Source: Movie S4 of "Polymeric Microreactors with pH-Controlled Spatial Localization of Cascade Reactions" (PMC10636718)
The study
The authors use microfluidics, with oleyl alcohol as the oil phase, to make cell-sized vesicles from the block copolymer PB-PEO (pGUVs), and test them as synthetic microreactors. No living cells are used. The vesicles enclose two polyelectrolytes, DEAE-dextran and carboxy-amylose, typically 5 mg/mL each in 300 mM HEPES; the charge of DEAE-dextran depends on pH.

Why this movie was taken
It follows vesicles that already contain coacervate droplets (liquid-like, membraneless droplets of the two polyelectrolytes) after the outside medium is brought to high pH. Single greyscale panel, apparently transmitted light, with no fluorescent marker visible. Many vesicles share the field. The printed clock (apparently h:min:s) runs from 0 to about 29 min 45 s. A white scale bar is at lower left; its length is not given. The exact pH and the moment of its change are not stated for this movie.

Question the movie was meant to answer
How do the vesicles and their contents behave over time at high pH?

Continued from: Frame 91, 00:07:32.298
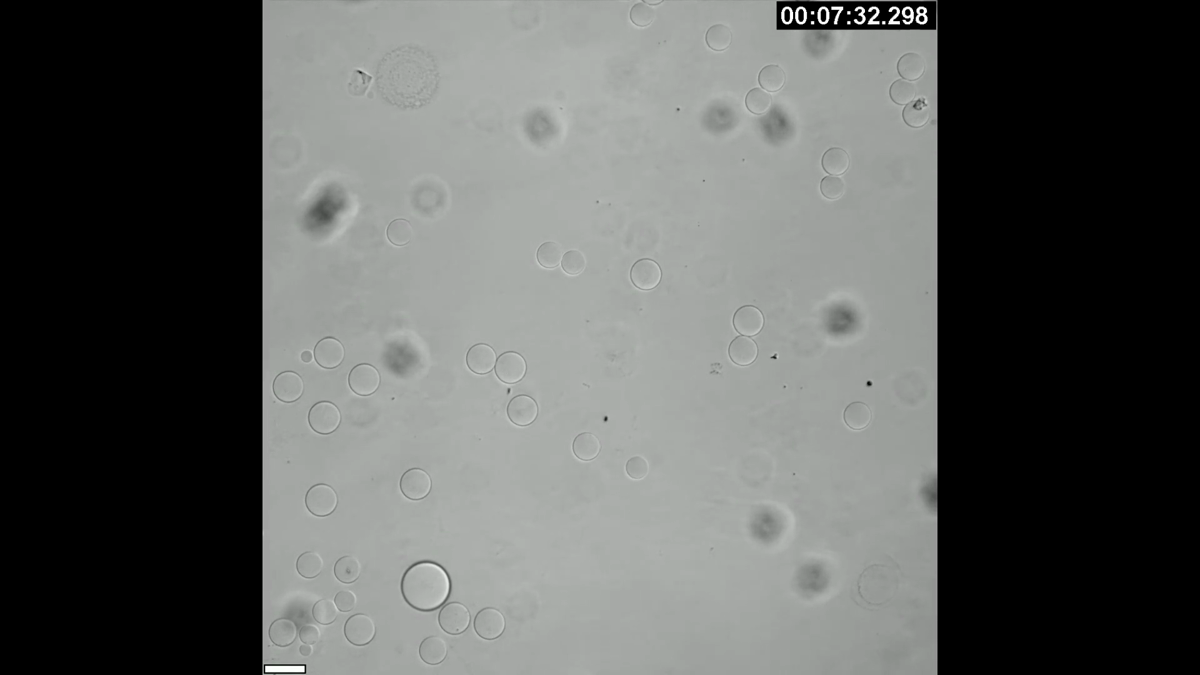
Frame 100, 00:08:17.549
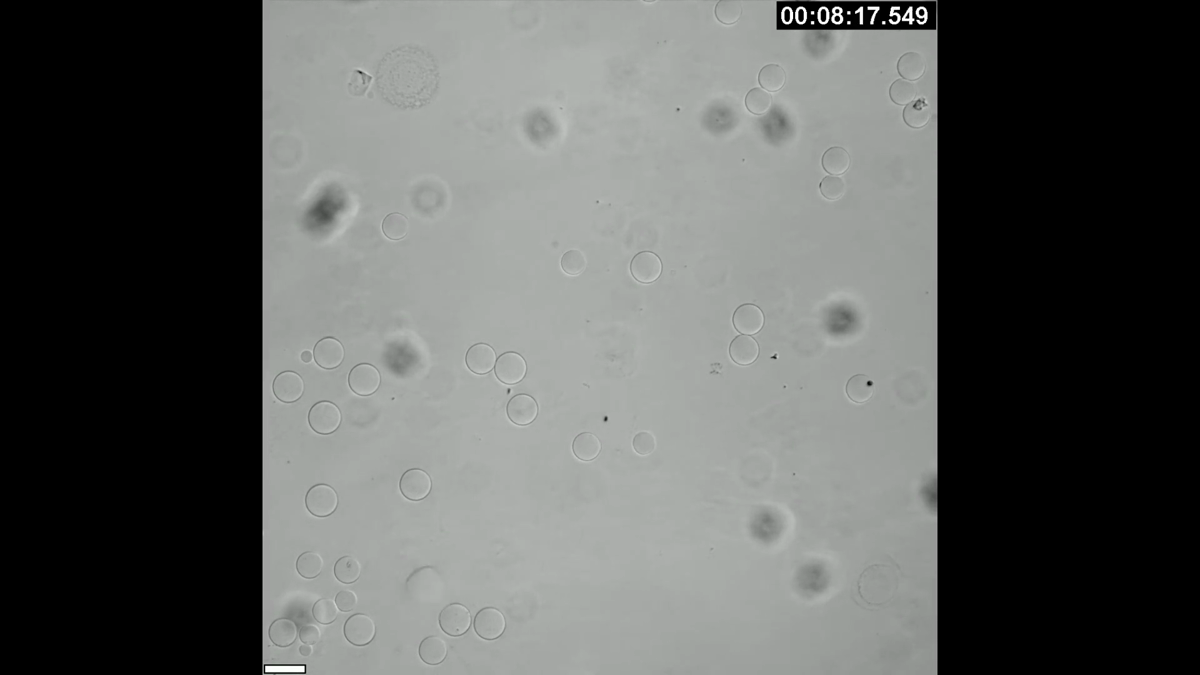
Coacervate dissolution is complete and no droplets re-form, so the polymers stay mixed; what continues is swelling and occasional membrane failure. Stationary vesicles are now about 8% wider than at the start, roughly a quarter more volume. The surviving heavy-rimmed compartment widens by about 4% and keeps its sharp rim until at least 8:07, but by 8:17 only a pale disc with a blurred partial edge remains in its place. Its membrane has most likely ruptured, and the optical contrast is fading as the dissolved polymers mix with the outside medium. It had lost its droplet over a minute earlier, so dissolution alone did not burst it at once. Because it fails while swelling, osmotic load on a flawed or oil-bearing wall is a likely cause, though most vesicles swell as much or more and survive.

In the touching pair above centre, one member disappears between 7:37 and 7:47, leaving a small smudge, while its partner stays round. Failure is therefore specific to individual membranes and does not spread through contact; the smaller vesicle beside the large compartment also survives. Most vesicles keep their shape, and loose ones still drift, now mainly toward the top edge.

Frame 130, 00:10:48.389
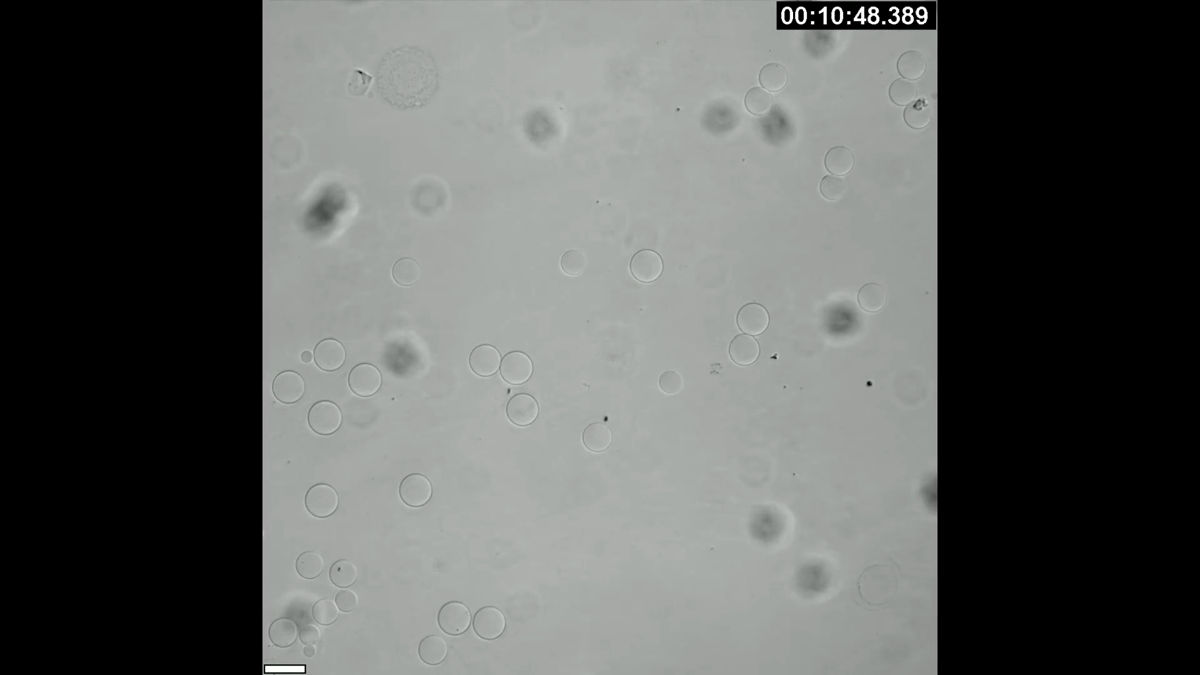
The vesicles stay in the dissolved, mixed state for these two and a half minutes, with no coacervate re-forming. This fits a lumen that remains too alkaline for DEAE-dextran to regain charge. They go on swelling, but more slowly: stationary ones reach about 11% above their starting width, close to 40% more volume. The centres of touching pairs move apart in proportion, so the widening is real and not a focus effect. The gain continues minutes after the droplets have gone, so water must still be entering. The dark spot that overlapped a vesicle at the right was fixed debris, because the vesicle drifts away and leaves it behind.

The pale disc left by the large compartment is gone by 8:22, as its contents mix with the medium; a compact remnant, probably collapsed membrane, lingers and slowly fades. One of the larger vesicles in the lower-left group is lost in the same few seconds and also leaves a small remnant, so it probably burst, while its neighbours survive. No further rupture is evident afterwards, and the remaining membranes stay round.

Loose singles still travel upward, and one leaves at the top edge, but a vesicle at upper left moves the opposite way, mostly before 9:33, then slows. The flow is therefore probably local and uneven, not one uniform stream.

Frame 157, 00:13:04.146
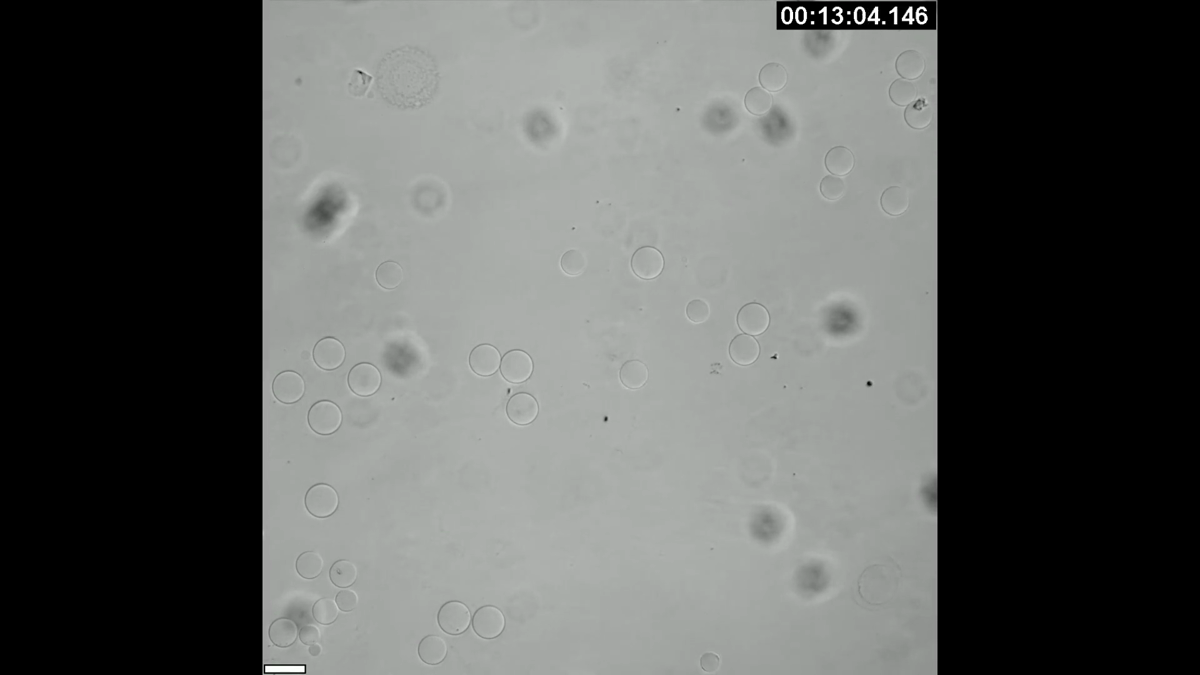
The polymers stay mixed, with no coacervate re-forming, while individual membranes continue to fail occasionally and swelling comes to an end. Stationary vesicles level off at about 12% above their starting width by about 12:00.

In the upper group of four vesicles at left, the tiny vesicle beside one of them fades to a faint smudge by 12:18. A larger, isolated stationary vesicle below them disappears within seconds after 12:18, also leaving a faint remnant. Both probably burst, because neither was drifting. They differ greatly in size; the larger fails about six minutes after its droplet dissolved and after widening by about a tenth, and the tiny one never showed a droplet. This fits chance rupture of weaker membranes held under osmotic stretch or alkaline stress better than a burst triggered by droplet loss. The other stationary vesicles stay round.

A small vesicle entering from the bottom edge also lacks a droplet, so the high-pH state probably extends upstream. Loose singles keep rising at different speeds. The upper-left vesicle creeps leftward, supporting uneven local flow.

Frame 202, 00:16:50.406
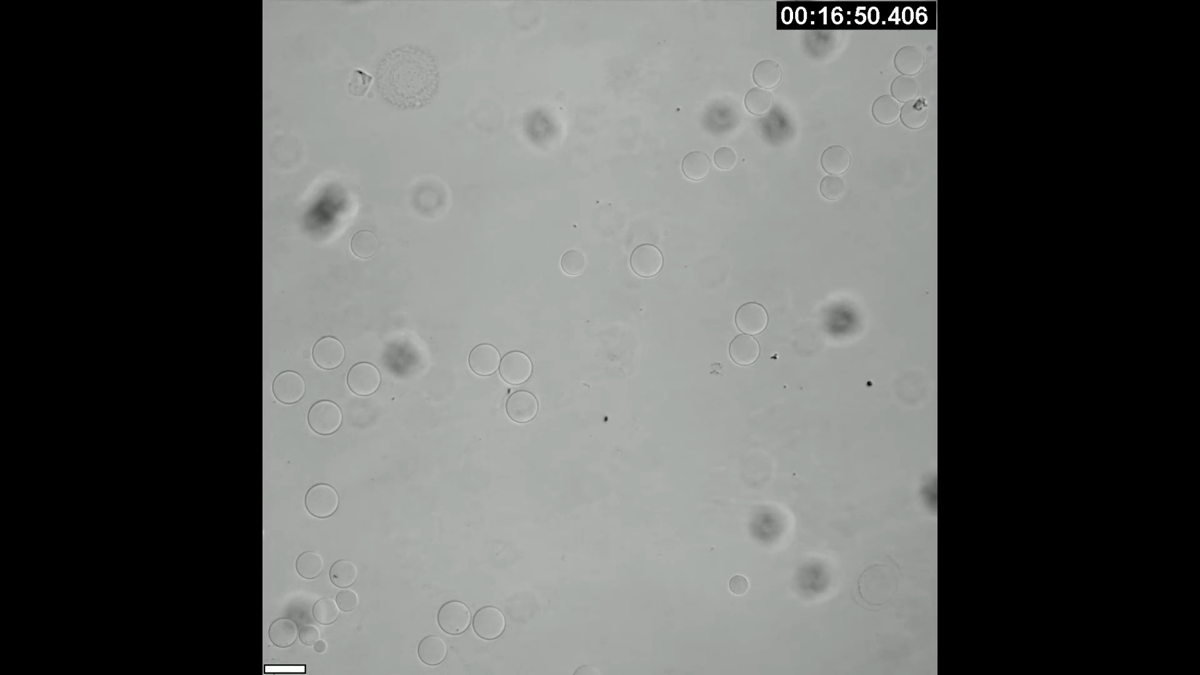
The compartments settle into a stable, mixed state: no coacervate re-forms, swelling has stopped, and for the first time in several minutes no focused vesicle is lost. Stationary vesicles hold steady at about 12% above their starting width, so water entry has reached balance. The weakest membranes have probably failed already, although with so few ruptures a quiet spell of little more than four minutes could be chance.

The loose single at the right drifts up and lodges against the trio held at the debris by about 15:35. It stays there as a fourth member without fusing, as expected for polymer membranes that touch but remain separate. Two rising vesicles also converge in mid-field: the larger starts behind but travels faster, so their floor contact or height in the flow probably differs. The upper-left vesicle stops moving leftward and turns upward after 15:35, faster by 16:50, so the local flow changes over time as well as place.

The dark speck in a lower-left vesicle, which sat on its droplet before dissolution, now wanders but stays within the outline, as expected for a particle set free in a fluid lumen.

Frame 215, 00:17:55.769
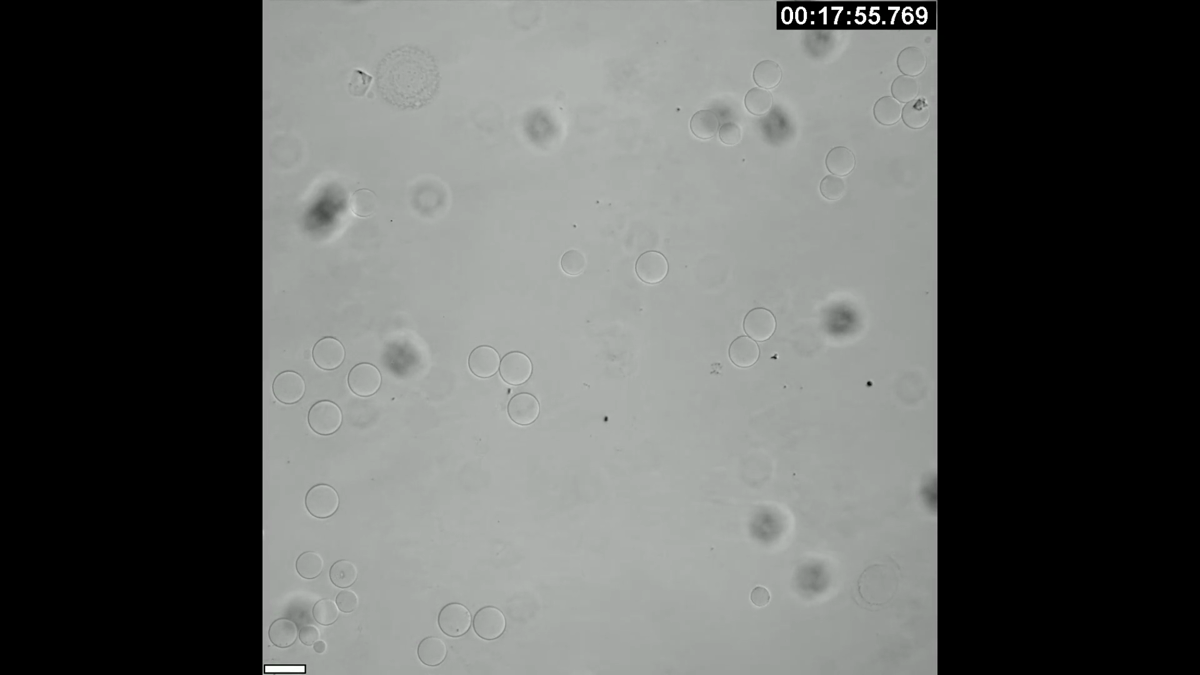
The mixed, high-pH state persists: no coacervate re-forms, membranes stay round without further swelling, and no vesicle fully in view is lost. A partly visible one at the bottom edge disappears by 17:10, probably carried out of view, though rupture cannot be excluded. This extends the quiet spell to about five and a half minutes, favouring the idea that most weak membranes have already failed.

The outside flow is what changes. The larger mid-field single and the small vesicle at lower right now move down and to the right, while the upper-left vesicle and the converging pair keep rising, so the flow diverges across the chamber. The larger of that pair overtakes the smaller and they come into apparent contact by about 17:40, without fusing.

In the touching pair right of centre, the upper member swings rightward around its nearly fixed partner. The lower one is probably held by the floor, and the contact acts as a flexible hinge, as in the earlier trios.

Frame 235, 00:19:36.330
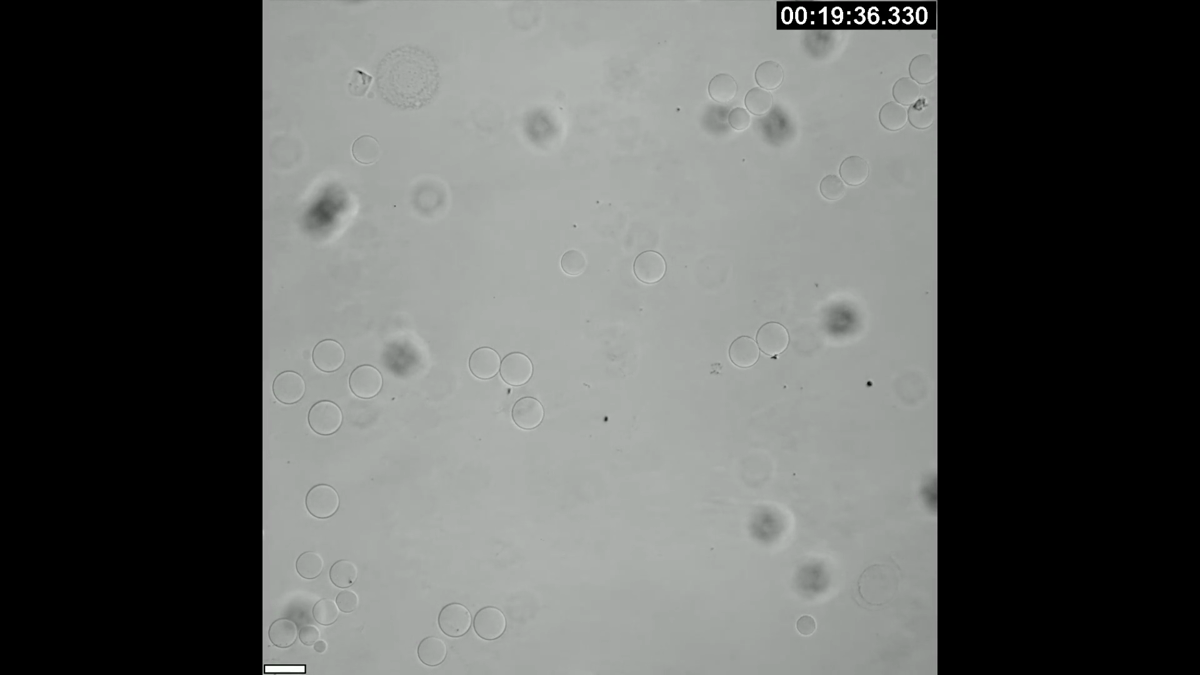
The vesicles remain stable and mixed, about 12 minutes after their coacervates dissolved. No dense phase re-forms, membranes stay round without further swelling, and every focused vesicle survives. About seven minutes have now passed since the last probable rupture, which strengthens the idea that the weakest membranes failed early and that high pH alone does not destroy the rest on this timescale.

The vesicle contacts pivot and can also release. In both touching pairs on the right, one member keeps swinging around a nearly fixed partner, in the same rotational sense, as expected if local flow pushes the freer vesicle. The top member of the group at the debris turns likewise. The converging pair, by contrast, separates: the larger vesicle pulls ahead by about 18:56, and the smaller reaches the neighbouring pair by 19:36. Their earlier contact was therefore brief or only apparent overlap, so touching does not always lead to adhesion.

The speck in the lower-left vesicle has moved from near its centre to the rim, still inside the outline, consistent with a particle in fluid.

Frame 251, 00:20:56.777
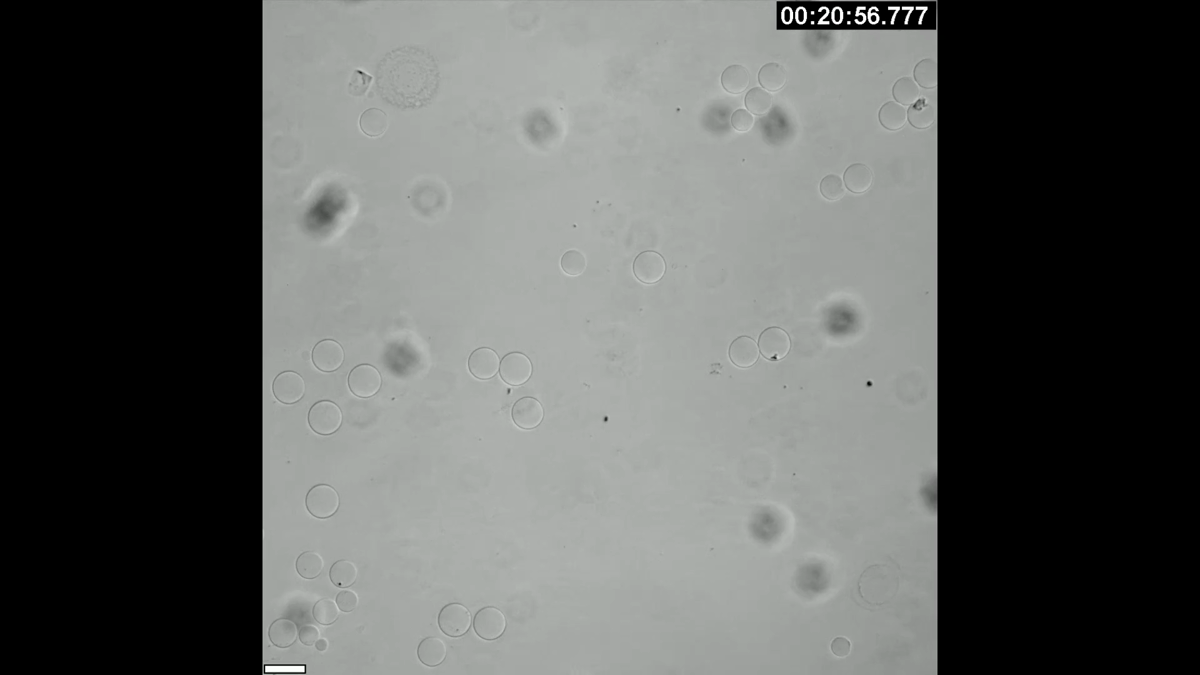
The vesicles stay stable and mixed: no coacervate re-forms, the membranes show no further swelling, and none is lost. More than eight minutes have now passed since the last probable rupture, so the surviving membranes tolerate high pH well beyond dissolution.

Flow still rearranges their contacts. In both touching pairs on the right and the group at the debris, one member swings on to the right and downward around a nearly fixed neighbour; the pair right of centre comes almost to rest after about 20:20. A free speck crosses this area in the same direction, faster than any vesicle in view, which supports flow as the cause and floor drag as the brake. The small lower-right vesicle also moves down and right, while the upper-left one rises slowly, so the flow remains uneven.

The larger vesicle that pulled ahead of its companion now turns rightward and nearly meets the same upper group, without fusing.

The lower-left speck shifts along its vesicle's rim and stays within the outline, consistent with confinement by the membrane, though attachment remains possible.

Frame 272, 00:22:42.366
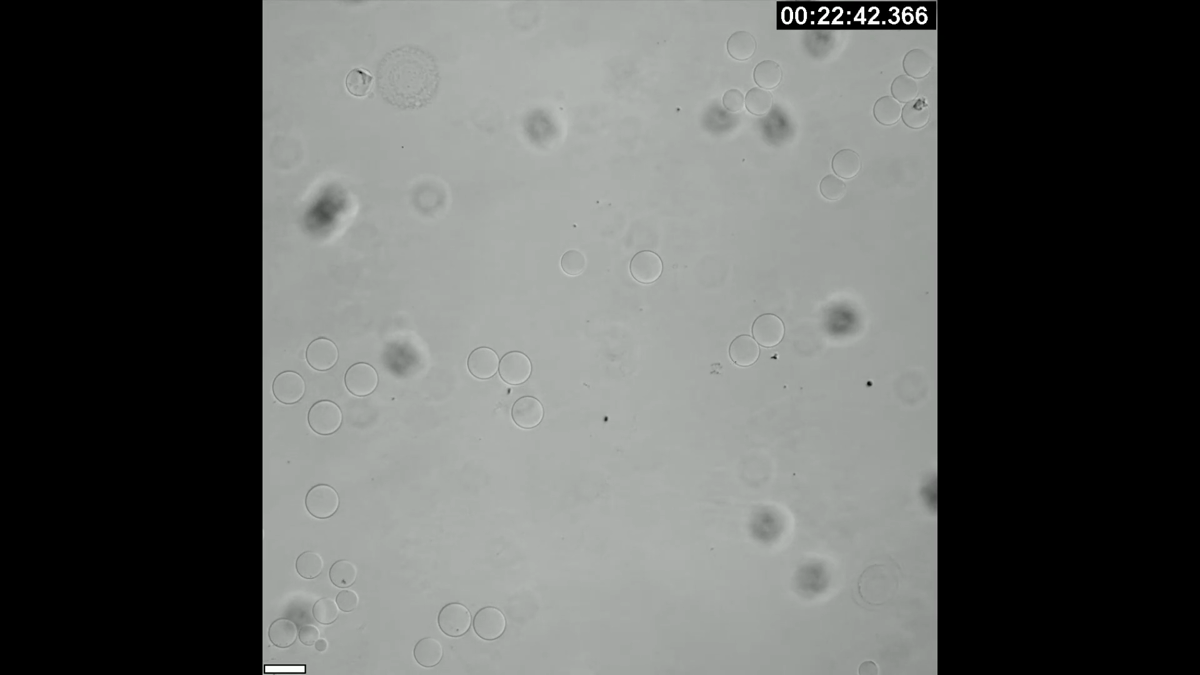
The compartments remain intact and mixed, with no coacervate re-forming and no further swelling. Ten minutes have passed since the last probable rupture, so membrane survival at high pH is no longer just a short quiet spell.

The outside flow changes. In both touching pairs on the right, the upper member now swings back upward and to the left around its nearly fixed partner. The reversal is fastest around 21:42 to 22:07, then slows. The contacts therefore act as hinges that work both ways, showing that weak adhesion persists without locking the membranes. In the upper group, the small lower member also pivots upward, and the larger passing vesicle rises away without joining. The small lower-right vesicle still moves down and right until it is partly out of view, so the reversal is local.

The upper-left vesicle slows as it reaches the angular debris and overlaps it while staying round, probably lying above or below it. The debris beneath the right-hand pair stays put as its vesicle leaves, so that piece was outside the vesicle.

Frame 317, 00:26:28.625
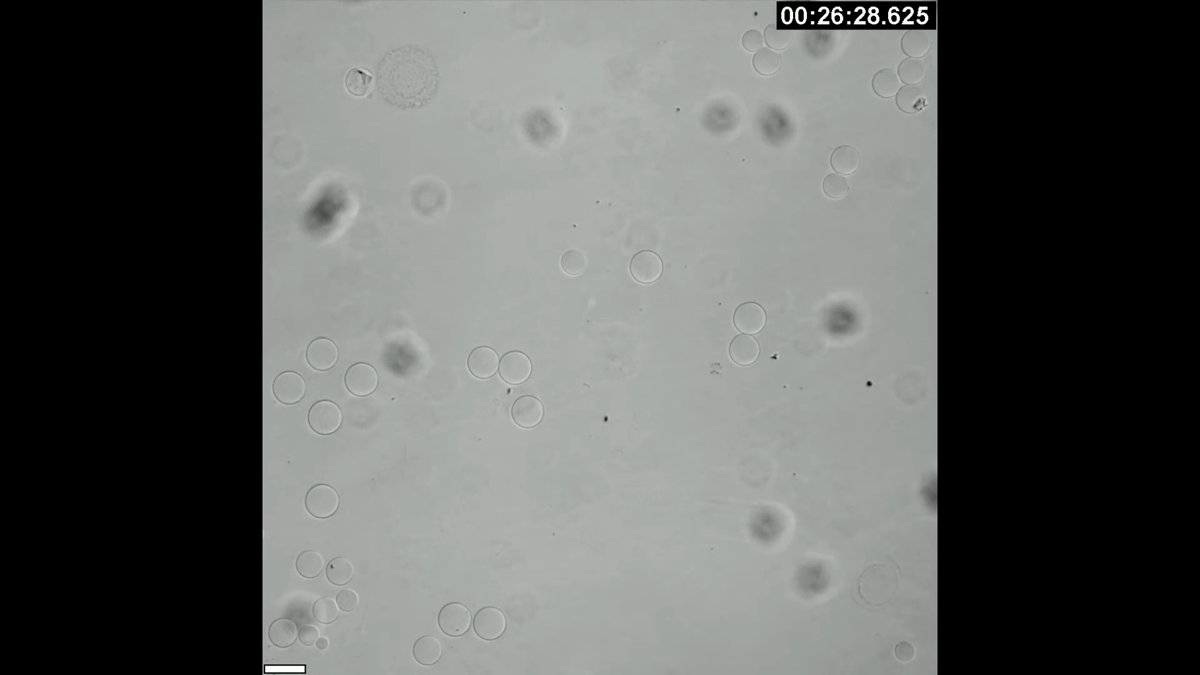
The compartments remain mixed and intact about 19 minutes after dissolution: no coacervate re-forms, no further swelling is measurable, and about 14 minutes have passed since the last probable rupture. The one vesicle lost from view drifts out through the top edge.

The outside flow turns upward again on the right. The small lower-right vesicle first creeps right, then rises back fully into view, and a free speck overtakes the upper trio as the trio rises. The pair right of centre swings until its members are nearly in line, then almost stops by 25:13, as expected for a hinge aligned with the flow. The pair above it swings left until about then and back right afterwards, so flow still differs locally.

The four-member group slips upward past its debris after 25:43, so that contact held it only temporarily. The upper-left vesicle, by contrast, stays at the angular debris, probably caught or stuck. The lower-left speck crosses to the opposite side of its vesicle without leaving the outline, favouring a mobile, confined particle.

